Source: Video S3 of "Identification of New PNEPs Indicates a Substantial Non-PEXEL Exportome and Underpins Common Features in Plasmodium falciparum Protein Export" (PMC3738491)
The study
The malaria parasite Plasmodium falciparum grows inside human red blood cells, within a vacuole, and sends some of its proteins out into the host cell. The authors tag candidate parasite proteins with GFP and image live infected cells to see where each one goes.

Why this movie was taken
It is part of the localisation of one candidate, PF13_0191 (also called MSRP5), a protein of the MSP7-related family. 3D7 parasites carry an extra, episomal copy of the gene fused to GFP at its C-terminus, driven by the crt promoter; no drug or other treatment is mentioned for this movie. Green is the GFP fusion protein. Left panel: GFP alone. Right panel: the same field, GFP over the transmitted-light (DIC) image. Olympus FV1000 confocal, 100x oil lens, 488 nm laser. Fifty single z-sections over 16 s (about 0.3 s apart), with a clock printed at top left. There is no scale bar, and the parasite stage is not stated for this movie.

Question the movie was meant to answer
Where in the infected red blood cell is the GFP signal, and does its position or shape change over seconds?

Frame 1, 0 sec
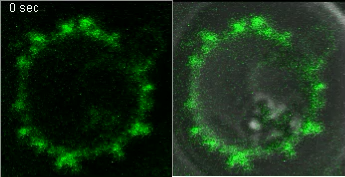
A *Plasmodium falciparum* parasite lives inside this red blood cell, wrapped first in its own plasma membrane and then in the vacuole membrane, with a thin lumen between the two. In general, secreted proteins enter that lumen first; those destined for the host must then cross the vacuole membrane, soluble ones through the PTEX translocon. The question is where MSRP5-GFP stops on this route, and whether the compartment holding it moves or reshapes within seconds.

At this moment MSRP5-GFP outlines the parasite. The ring encloses the refractile granules, probably haemozoin in the food vacuole, and lies inside the faint outer arc that I read as the red cell edge. The host cytosol between them is mostly dark, so there is little sign of a large exported pool. This fits retention in the vacuole lumen or at its bounding membranes, which light microscopy cannot separate.

The ring is beaded, with several foci bulging outward, suggesting lumenal pockets or short vacuole extensions. About a quarter turn from the granules the ring has a gap, and beyond it a dim, hollow loop about a quarter of the parasite's width bulges into the host cytosol; it may be a vacuole extension bent or ballooned outward. Weak signal among the granules could be GFP taken up with endocytosed material. A faint internal curve near the gap may be protein in transit through the ER. The parasite's size suggests a trophozoite or later stage. One frame cannot show motion.

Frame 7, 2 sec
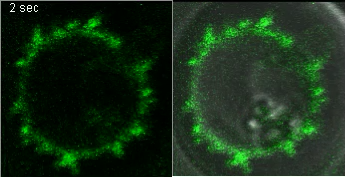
The vacuole's edge is flexing in place: most pockets holding MSRP5-GFP keep their stations around the parasite while changing shape within a second or so. At the crest, opposite the food vacuole, the focus farther from the gap loses its compact bright core and spreads into two weaker patches. Further along, another focus sharpens into an outward-pointing spike, and near 1 sec a faint side arm arches outside the ring between this spike and the next bead. The elongated projection beside the food vacuole shortens early on. The forked focus persists throughout.

These changes differ from place to place while the ring and red cell edge hold still, so drift of the whole cell cannot explain them. Flexible vacuole extensions, swaying thermally with MSRP5-GFP redistributing inside them, probably can, although tips tilting through the single optical plane would look similar. The foci's attachment to the ring argues against free vesicles in the host cytosol, which stays mostly dark.

The gap and the dim hollow loop beyond it also persist, so neither is a momentary fluctuation. The granules barely move over these two seconds, so the food vacuole gives no sign of the churning at the vacuole's edge.

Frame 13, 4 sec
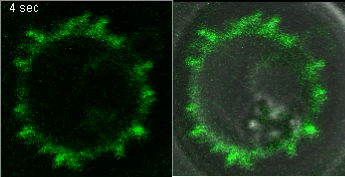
The vacuole extensions are pivoting about bases that stay anchored at the parasite's edge. The spike on the side opposite the food vacuole shows this best: it stands upright, then over about a second leans steadily away from the neighbouring crest of foci while its root stays on the ring. Such a progressive swing in one direction favours a flexible extension bending within the plane over tips merely blinking through focus. Along the crest, separate beads blur into a broad band and then form oblique ridges, so MSRP5-GFP is probably redistributing in connected pockets, with no need for fresh secretion.

A small hollow-looking patch appears outside the ring beside the spike, where the side arm arched earlier, then becomes diffuse. It could be a looped extension whose neck lies out of plane; a budding vesicle is less likely, but not excluded.

The forked focus separates into clearer lobes without leaving its station. The larger loop beyond the persistent gap keeps its place and its dark centre while the small extensions reshape. A hollow outline means that MSRP5-GFP lies in a thin layer around the loop and does not fill it, as would a bent tubule or a folded sheet of vacuole enclosing host cytosol. In *P. berghei*, vacuole tubules also form large loops, and some loops and vesicles there are detached (PMC4518229), so a separate vesicle touching the vacuole remains possible.

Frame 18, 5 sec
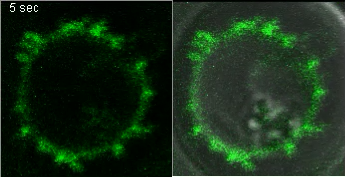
The vacuole extensions keep changing shape reversibly while rooted at the parasite's edge, and this interval shows one lengthening. Beside the food vacuole, the compact bright focus of MSRP5-GFP sprouts an outward tip within a fraction of a second. By 5 sec it has become a thinner, dimmer projection. Because this projection had shortened earlier, an extension swinging into the optical plane, or protein spreading along it, is more likely than new membrane growth.

Opposite the food vacuole, the leaning spike loses its outline and becomes a broad cluster, nearly joining the next bead along the ring. A hollow centre appears there, fills and reappears. Its recurrence at an anchored site favours a curled or looped extension over a departing vesicle, although signal noise could add to the hollow look.

Between the foci flanking the food vacuole and the gap, MSRP5-GFP narrows to a thin continuous band, consistent with pockets that open onto one shared lumen. The gap persists, and the host cytosol remains mostly dark, so no release from the vacuole is evident.

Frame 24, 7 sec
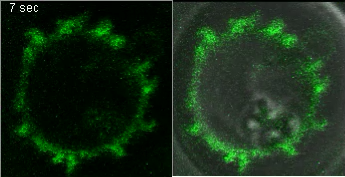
The vacuole extensions go on bending and reshaping, and the one beside the food vacuole starts to shift its root along the parasite's edge. Its thin projection contracts into a blunt knob, which broadens and dims against the ring, then by 7 sec stands out again as a hooked tip joined to the ring. The bright focus it grew from has gone, leaving a separate bead on one side and the projection's root displaced to the other. The extension may be sliding over the parasite's surface, or MSRP5-GFP may be moving from one short tubule into its neighbour. Since the signal stays in contact with the ring, release of a vesicle is not needed.

Opposite the food vacuole, the hollow cluster fills and compacts, while the bead next to it stretches into a band along the ring, which fits a loop folding back. The forked focus resolves into two prongs, one lengthening outward.

Inside the parasite, the faint GFP curve between the gap and the granules is still present, as it has been from the start. It follows one side of a rounded body seen in DIC next to the granules, so perinuclear ER is likely and an infolded vacuole membrane is possible. The host cytosol remains mostly dark.

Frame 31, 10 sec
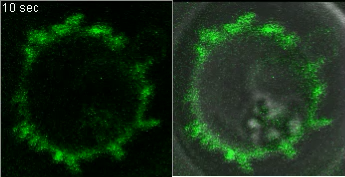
The vacuole extensions are still cycling through shapes, and the one beside the food vacuole straightens while its neck comes and goes. Just after 7 sec its knob looks cut off from the ring, within a fraction of a second it is joined again, the neck fades once more near 8 to 9 sec, and by 10 sec it is a straight, thin projection continuous with the ring. The knob stays about as far out throughout, so this is not withdrawal and regrowth. Repeated loss and recovery of a link at one site strengthens the case for one flexible tubule whose neck dips out of the optical plane or briefly holds little MSRP5-GFP, and weakens the case for budding.

Opposite the food vacuole, the hooked cluster opens into two lobes with a notch, then flattens toward the neighbouring crest focus, which briefly forks before leaning over. Neither cluster leaves its station, so bending with MSRP5-GFP shifting inside remains sufficient.

The curve of faint GFP inside the parasite lies near a faint curved DIC edge and stays put, which supports a real internal membrane, perhaps perinuclear ER. The gap and the hollow loop beyond it persist, and the host cytosol remains mostly dark.

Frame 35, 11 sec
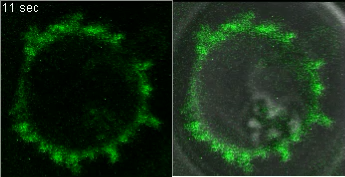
The tethered extension beside the food vacuole now swings within the optical plane, where earlier its knob seemed to come and go through focus. It tips one way, crosses to the other side within about a third of a second, then holds that angle to 11 sec. Its length changes little and its base stays joined to the ring. A fast swing followed by a pause fits a flexible tubule jostled in fluid host cytosol, though one reversal cannot rule out an active push. The red cell's skeleton lies under its outer membrane, so little should restrain a tubule deeper inside.

The next focus along the food vacuole narrows from a blunt lump into a stalked projection, and MSRP5-GFP near it collects into a separate bead. On the opposite side, the crest foci spread into a nearly continuous band, which fits fluorescent protein shifting between connected pockets, or pockets tilting into focus. The gap persists, and no focus visibly leaves the ring.

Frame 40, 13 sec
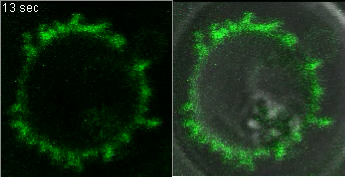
The vacuole extensions keep wavering, and the one beside the food vacuole now reverses direction repeatedly. It swings level, tips back, shows a knob on a faint neck, then swings out again and by 13 sec is straight and joined to the ring. Back-and-forth motion without net progress favours thermal jostling over a sustained directed push, although irregular active forces remain possible.

Opposite the food vacuole, the broad band of MSRP5-GFP breaks up within about a second into a compact bright focus and smaller beads. The pockets therefore had not permanently fused; protein probably shifted between them, or they tilted through focus. One outer bead looks almost detached around 12 sec but is faintly linked to the ring again by 13 sec, so a thin neck is likelier than a free vesicle. The nearby leaning spike straightens, and its base joins the flattened crest focus.

The forked focus, which had kept its prongs until now, loses them near 12 sec and becomes a dim, diffuse skirt on the ring. Its peak signal falls by about a third to a half while the whole field hardly dims, so bleaching cannot explain it; the prongs probably tilted out of the plane or folded down.

The gap and internal curve persist. The host cytosol stays mostly dark, consistent with continued retention at the vacuole.

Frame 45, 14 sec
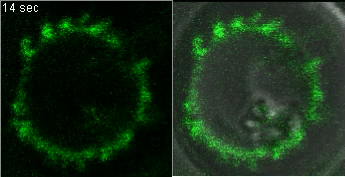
The vacuole extensions keep bending on fixed roots, and one now shows its looped form most clearly. Opposite the food vacuole, the outer bead separates again from its base, dims, then reconnects within about half a second, and by 14 sec it is a hook curling around a dark centre. MSRP5-GFP outlining a curved path that ends on the ring supports a bent tubule crossing the optical plane and weakens the free-vesicle reading, though a vesicle touching the ring is not excluded.

Beside the food vacuole, the tethered extension tilts, fades along its length and leaves only a faint stub. It fades without any bead moving off, so it probably swung out of focus; true retraction remains possible.

The crest band breaks into separate knobs while beads near the food vacuole blur into a smoother band, so these changes are local and not a coordinated contraction of the vacuole. The gap persists and the host cytosol stays mostly dark.

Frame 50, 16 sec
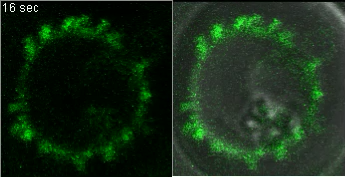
The vacuole extensions are still bending as the movie ends, but the one beside the food vacuole does not clearly return. Its site carries only a faint smear near the end and remains dim at 16 sec, while the ring beneath it stays in place. A tubule lying above or below the optical plane would look like this, but collapse onto the vacuole or drainage of MSRP5-GFP into the ring would too, and the movie ends before they can be told apart.

Opposite the food vacuole, the hook fills, leans toward the neighbouring crest focus, then stands upright again within about a second, as a flexible tubule would. Along the flank, a cluster splits into lobes and a short sideways projection appears, perhaps tilting into focus. At the site of the former fork, one weak prong shows again at 16 sec. The gap remains weak, and the hollow loop beyond it is still in place.

Over 16 seconds, MSRP5-GFP stays at the parasite's edge while its extensions reshape within fractions of a second. This fits vacuole retention, but without a membrane marker the compartment remains inferred, and slow or low-level export is not excluded.

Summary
MSRP5-GFP outlines the parasite, probably because the secreted protein collects in the vacuole lumen or at its bounding membranes and goes no further. The outline is beaded from 0 sec, with pockets or short extensions projecting into a host cytosol that stays mostly dark. At a gap in the outline, a dim hollow loop about a quarter of the parasite's width projects further out and persists to the end.

The small extensions reshape within fractions of a second. At the clearest foci opposite the food vacuole, bases stay within about 5 to 10 degrees around the parasite's rim while tips shift by 10 to 16 degrees. The spike there leans over by 4 sec, and the crest foci blur into ridges. The extension beside the food vacuole is compact at 4 sec; its root then shifts along the rim, by roughly half the extension's own length, and by 10 sec it is a thin straight projection. It swings near 11 sec, is extended at 13 sec, fades around 14 sec and has not clearly returned by 16 sec. The forked focus keeps its prongs until about 12 sec and then flattens. Crest foci join and separate again between 11 and 16 sec.

Flexible tubules jostled by thermal motion, with protein shifting inside them, probably explain this. Tilting through the single optical plane contributes an unknown share.

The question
MSRP5-GFP lies at the parasite's edge, with foci, projections and one larger loop reaching a short way into the host cell. Its overall position does not change over 16 sec, but the local shape does: compare 0 with 4 sec for the crest, and 4, 10, 13 and 16 sec for the extension beside the food vacuole.

The movie answers the shape-and-movement part clearly and the location part partly. Vacuole retention is the likeliest reading, but no membrane marker separates the lumen from either membrane. Another candidate, PF14_0045-GFP, shows separate foci and no such outline in its companion movies, so the outline is not a general result of GFP tagging. One plane in one cell cannot exclude low-level export. Expression from an extra copy under the crt promoter may also alter normal timing, amount or location.

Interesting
1. The extensions swing back and forth from the ring (10 to 13 sec). This could be passive bending of membrane tubules in fluid cytosol; moderately sure. Similar vacuole tubules in *P. berghei* make undirected movements that actin, tubulin and motor inhibitors do not stop, and photobleaching shows that their lumen is open to the vacuole (PMC4518229). Fast volumetric imaging with a vacuole-membrane marker, before and after ATP depletion, and photobleaching of one extension would test both points here.

2. A gap persists about a quarter turn from the granules, with the hollow loop beyond it in every frame. It may be a bent tubule or a folded sheet of vacuole enclosing host cytosol; moderately sure that it is a real structure, less sure of its form or of its connection to the ring. A z-stack with membrane and lumenal markers, and photobleaching of the loop, would decide.

3. Faint GFP lies among the granules and along a fixed internal curve throughout. The first could be protein taken up with host cytosol, as a small share of another protein trafficked through the vacuole, PfA-M1-GFP, reaches the food vacuole in trophozoites (PMC2914058). However, the PF14_0045-GFP parasite also shows weak signal among its granules, so it need not be specific to MSRP5, and autofluorescence could contribute. The curve is probably perinuclear ER in transit; low confidence for both. Untagged controls, ER and DNA markers, and blocking secretion with brefeldin A would help.

